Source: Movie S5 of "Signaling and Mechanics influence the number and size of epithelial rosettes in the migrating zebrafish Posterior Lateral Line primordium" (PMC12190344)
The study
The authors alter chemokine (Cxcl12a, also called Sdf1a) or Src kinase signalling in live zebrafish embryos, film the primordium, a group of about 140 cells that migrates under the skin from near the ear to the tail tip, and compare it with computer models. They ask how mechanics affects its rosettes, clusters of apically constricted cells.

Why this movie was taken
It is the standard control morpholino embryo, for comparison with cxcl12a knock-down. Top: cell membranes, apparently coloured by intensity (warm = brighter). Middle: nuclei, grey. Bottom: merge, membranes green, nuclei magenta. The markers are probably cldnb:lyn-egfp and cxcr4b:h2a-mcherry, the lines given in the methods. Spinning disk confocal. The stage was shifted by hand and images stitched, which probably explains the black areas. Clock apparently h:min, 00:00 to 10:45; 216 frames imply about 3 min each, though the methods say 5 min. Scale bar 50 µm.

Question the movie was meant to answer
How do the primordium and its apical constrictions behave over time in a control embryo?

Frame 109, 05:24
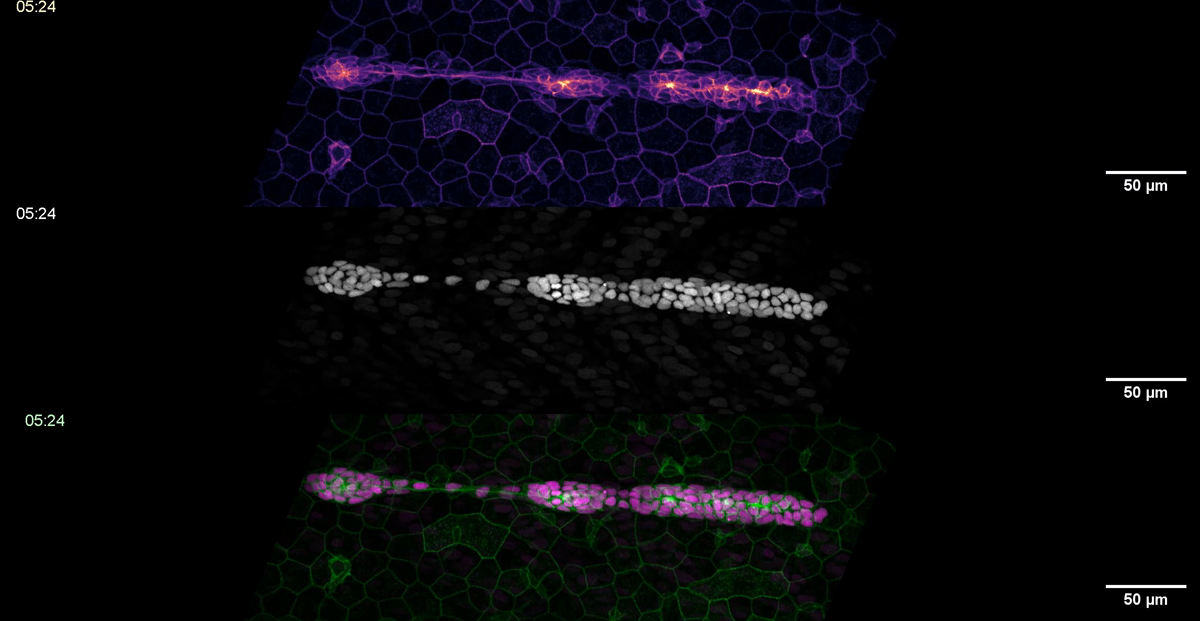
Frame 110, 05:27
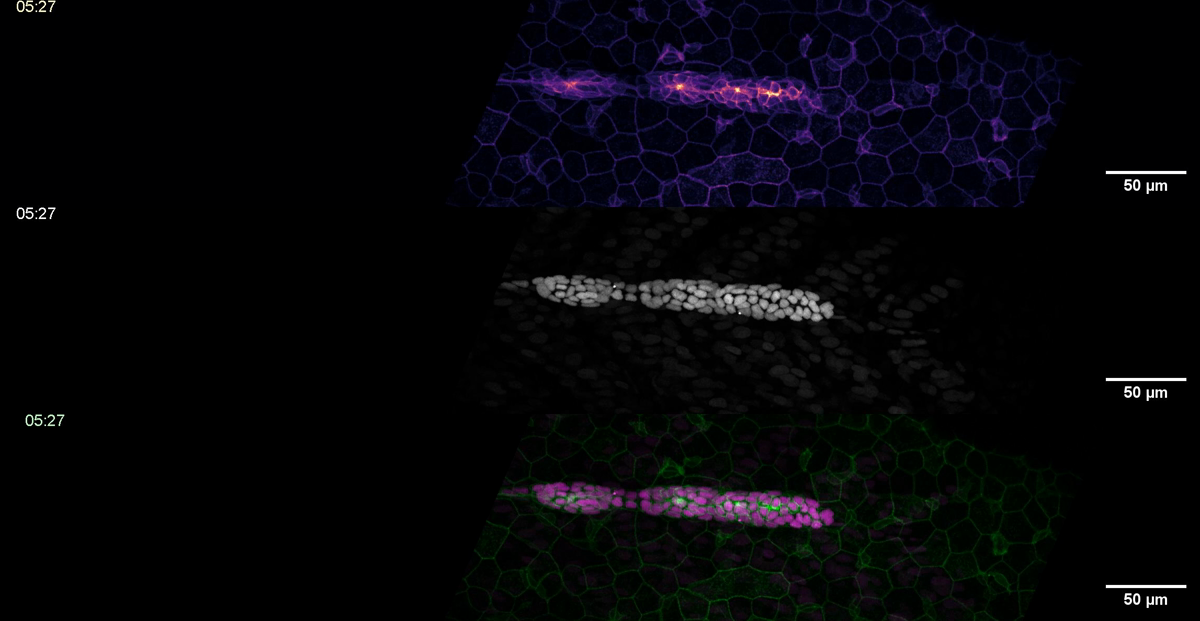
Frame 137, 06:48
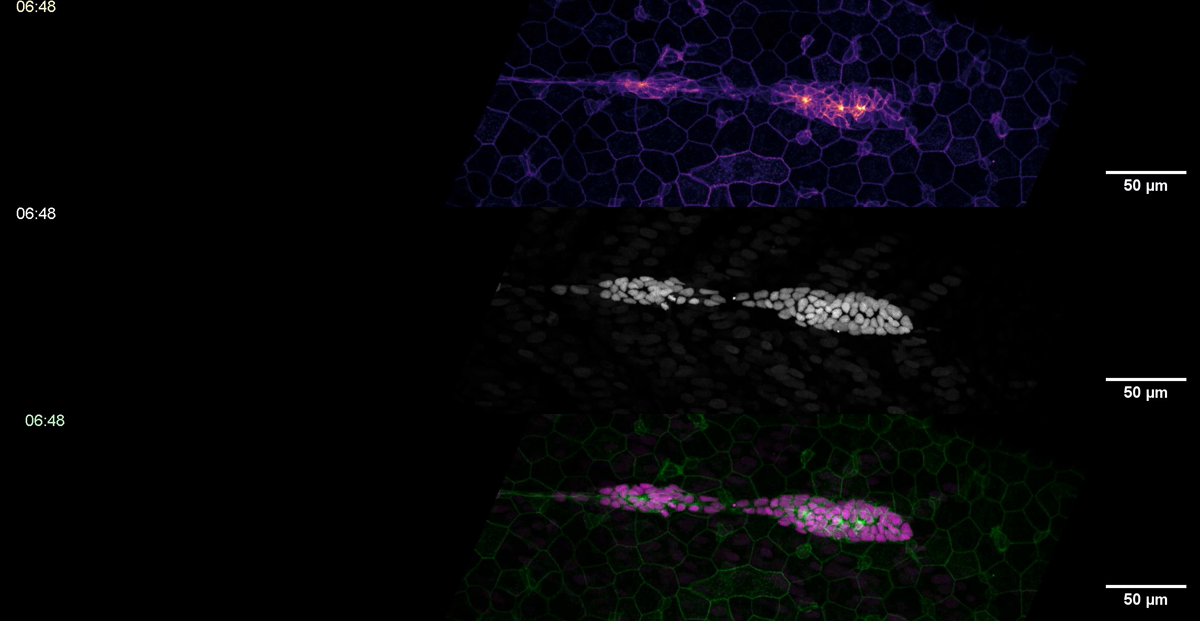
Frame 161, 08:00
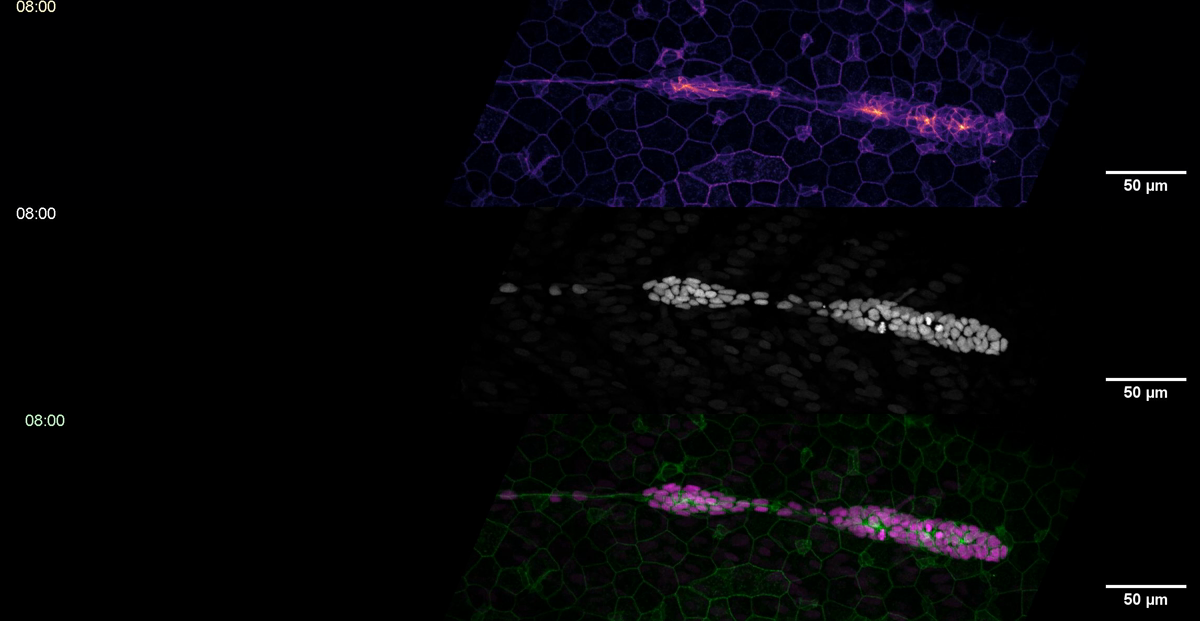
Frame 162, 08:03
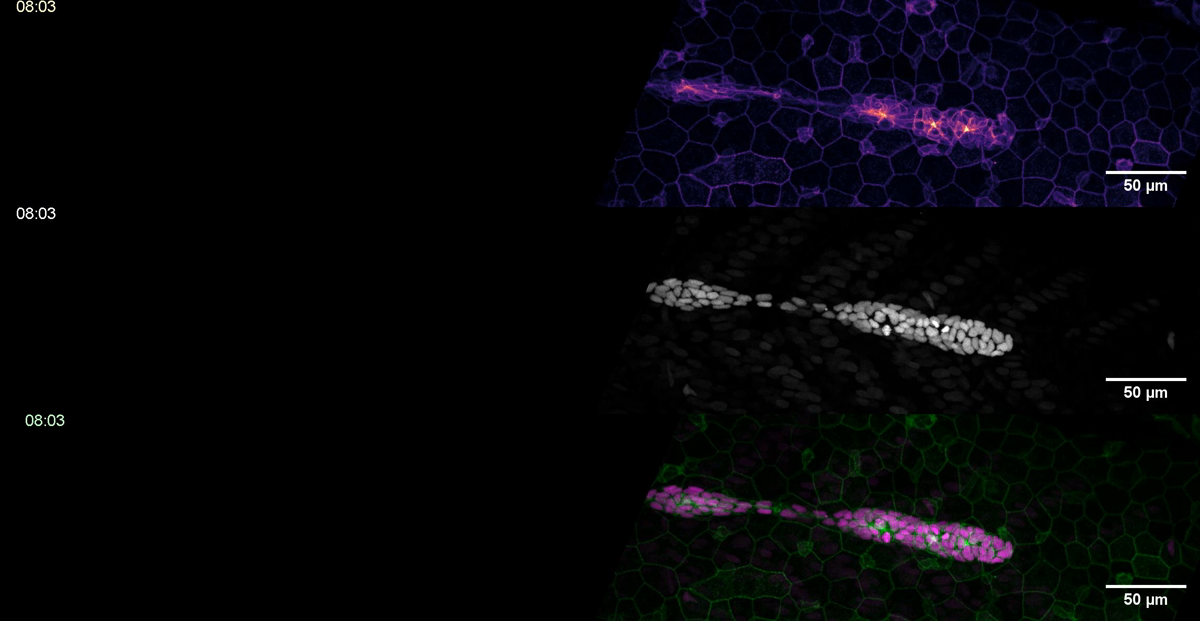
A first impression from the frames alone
A middle rosette outruns both the leaders and the followers. Seen: from 05:27 to 06:48 the third centre advances about 78 µm, the tip only about 49 µm, and the second rosette moves at about 0.55 µm/min. The neck behind the third centre therefore opens (about 68 to 101 µm) while the tissue ahead of it shortens (about 95 to 66 µm). A weaker version occurs at 03:30-04:03 (third centre about 1, tip about 0.8, rear centre about 0.2 µm/min). Inference: leader pulling alone does not readily make the middle the fastest part for over an hour. Either mid-group cells generate their own traction, or tissue stretched at 04:06-05:24 recoils slowly. Trailing-cell lamellipodia are known, but a switch of the driving region to a middle rosette is not in the background.

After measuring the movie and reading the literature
Leaders slow first; the middle slows later
In one control zebrafish embryo, the front of a migrating cell group slowed sharply while the middle kept its pace for tens of minutes, so the middle outran the front for about 69 minutes and the group shortened like a concertina.

Missing tests first: nothing here measures force, protrusions or chemokine, so the cause of the slow-down and what moves the followers are untested. The rearward delay discussed below is clear in only 1 of 4 embryos.

The motion described by the first reader is real. Between frames 110 and 137 the third rosette moves 78 µm, the tip 49 µm and the second rosette 43 µm. Nuclear texture around the third rosette moves at 0.92 µm/min against 0.63 near the tip, so cells outrun the leaders, not only the bright apical spot. Skin and muscle stay registered.

The larger change is at the front. Its speed falls from 1.29 to 0.51 µm/min over about an hour, while the third rosette's zone goes 1.05, 1.19, 0.95. That early rise means the rosette does not simply coast. Excess speed is graded, third over fourth over fifth over tip. By frames 127-137 the tip has re-accelerated, the third rosette is slower, and the group then lengthens. The front bends ventrally, becomes blunt, then sends out a new nose.

In this embryo the fifth, fourth and third rosettes follow the leaders' speed by about 9, 21 and 48 min. Bins at fixed distance from the tip correlate beyond phase-randomised surrogates. The second rosette has no resolvable delay. A slow zone fixed on the flank fits fairly well, but less well than a fitted delay.

Elsewhere support is mixed. The morphant passes at 2 of 4 distances, the wild-type control shows the same order without significance, and the heat-shocked embryo shows no lag. Outrunning bouts occur in both chemokine-perturbed embryos and not in the other control by my PIV, although the authors' colour map shows the extreme tip slower than the middle there.

The best reading is a spontaneous concertina: leaders slow and followers continue, through their own motility or delayed coupling. Kinematics cannot separate these, nor fully exclude drive from the third rosette. The preprint describes concertina compression after chemokine manipulation, and its panels of this embryo skip the compression. The Development version reports periodic slowing and speeding in control embryos. So the phenomenon is largely known; the measured delay is what I did not find. In this single event rosettes approached from 36 to 22 µm and stayed distinct.

Next test: cut just behind the leaders during a slow-down. Followers that continue for tens of minutes have their own traction; prompt slowing would favour pulling or recoil.

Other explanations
1. Slow recoil of tissue stretched at 04:06-05:24: about 0.4 as a contributor (not exclusive). For: R3-tip reached about 95 µm before the event and R3 sped up after the tip's fast phase. Untested: needs cutting.
2. Driving region switches to R3: about 0.12. For: R3 speeds up to 1.19. Against: excess speed is graded (R3>R4>R5>tip), and the larger change is the leaders slowing. Kinematics cannot exclude it.
3. Slow zone fixed on the embryo's flank, met by each part in turn: about 0.15 for the followers. It fits fairly well (r 0.74-0.86) but less well than delay (0.91-0.97), whose lag was fitted for each rosette while this model had no free parameter. It remains a possible reason for leader slowing; the tip bends ventrally then.
4. Apical spot shifting relative to cells: minor; 0.97 vs 0.92 µm/min.
5. Stage shift, stitching, drift: unlikely as main cause.
6. Division pushing: mitoses are visible, not counted, so untested.

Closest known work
PMC13405218 (opened, passages): nearest. Same tissue and concertina; says control primordia periodically slow and speed. Left as possibly new: a measured rearward lag, and one control compression (R3-R4 36 to 22 µm) in which the rosettes stayed distinct.
PMC12190344 (source, opened): leader slowing with trailing cells continuing, perturbed embryos only.
PMC7688310 (opened, passages): trailing and superficial cells carry FGF-dependent lamellipodia; supports follower motility, not this timing.
PMC13286361 (opened, passages): adhesion in the primordium. It cites Yamaguchi 2022, which my search did not retrieve; a rear-traction account is a lead only.
PMC5990758 (abstract only): backward velocity waves in cultured monolayers; same kind of kinematics, different system.
PMC4109844 (abstract only): propagating waves of coordination in monolayers.

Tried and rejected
Results against or not supporting the delay and concertina reading:
- S1 (wild type): lags 10, 25, 45, 55 min, but surrogate p 0.13-0.77; authors' PIV of it (S3): 5, 25, 35, 50 min, p 0.07-0.27; 41 frames, one pulse.
- S3 colours put the front-most bin at 0.91 and the middle at about 1.15 µm/min on average, so by the authors' map the middle does exceed the tip in wild type. My PIV gives 1.18 and 1.17. Agreement is 0.54 in the tip bin, 0.87-0.98 elsewhere. The tip bin is therefore method-dependent, and 'no bouts in S1' is uncertain.
- S6: only 2 of 4 distances pass (p 0.000, 0.011, 0.091, 0.352); first-half lags are out of order (24, 9, 12, 21 min).
- S2: zero lag at three of four distances after detrending.
- Bouts without a clear tip fall: S5 171-179 (0.57 to 0.49) and S6 101-112 (0.41 to 0.36); the middle was already faster before both.
- R2 has no resolvable lag.
Other: R4 and R5 tracks before about frame 90 may be unreliable; PIV bins at fixed distance do not depend on them. A check returned no output and was redone in a check. No per-nucleus tracking, mitosis count or lag confidence interval was made.

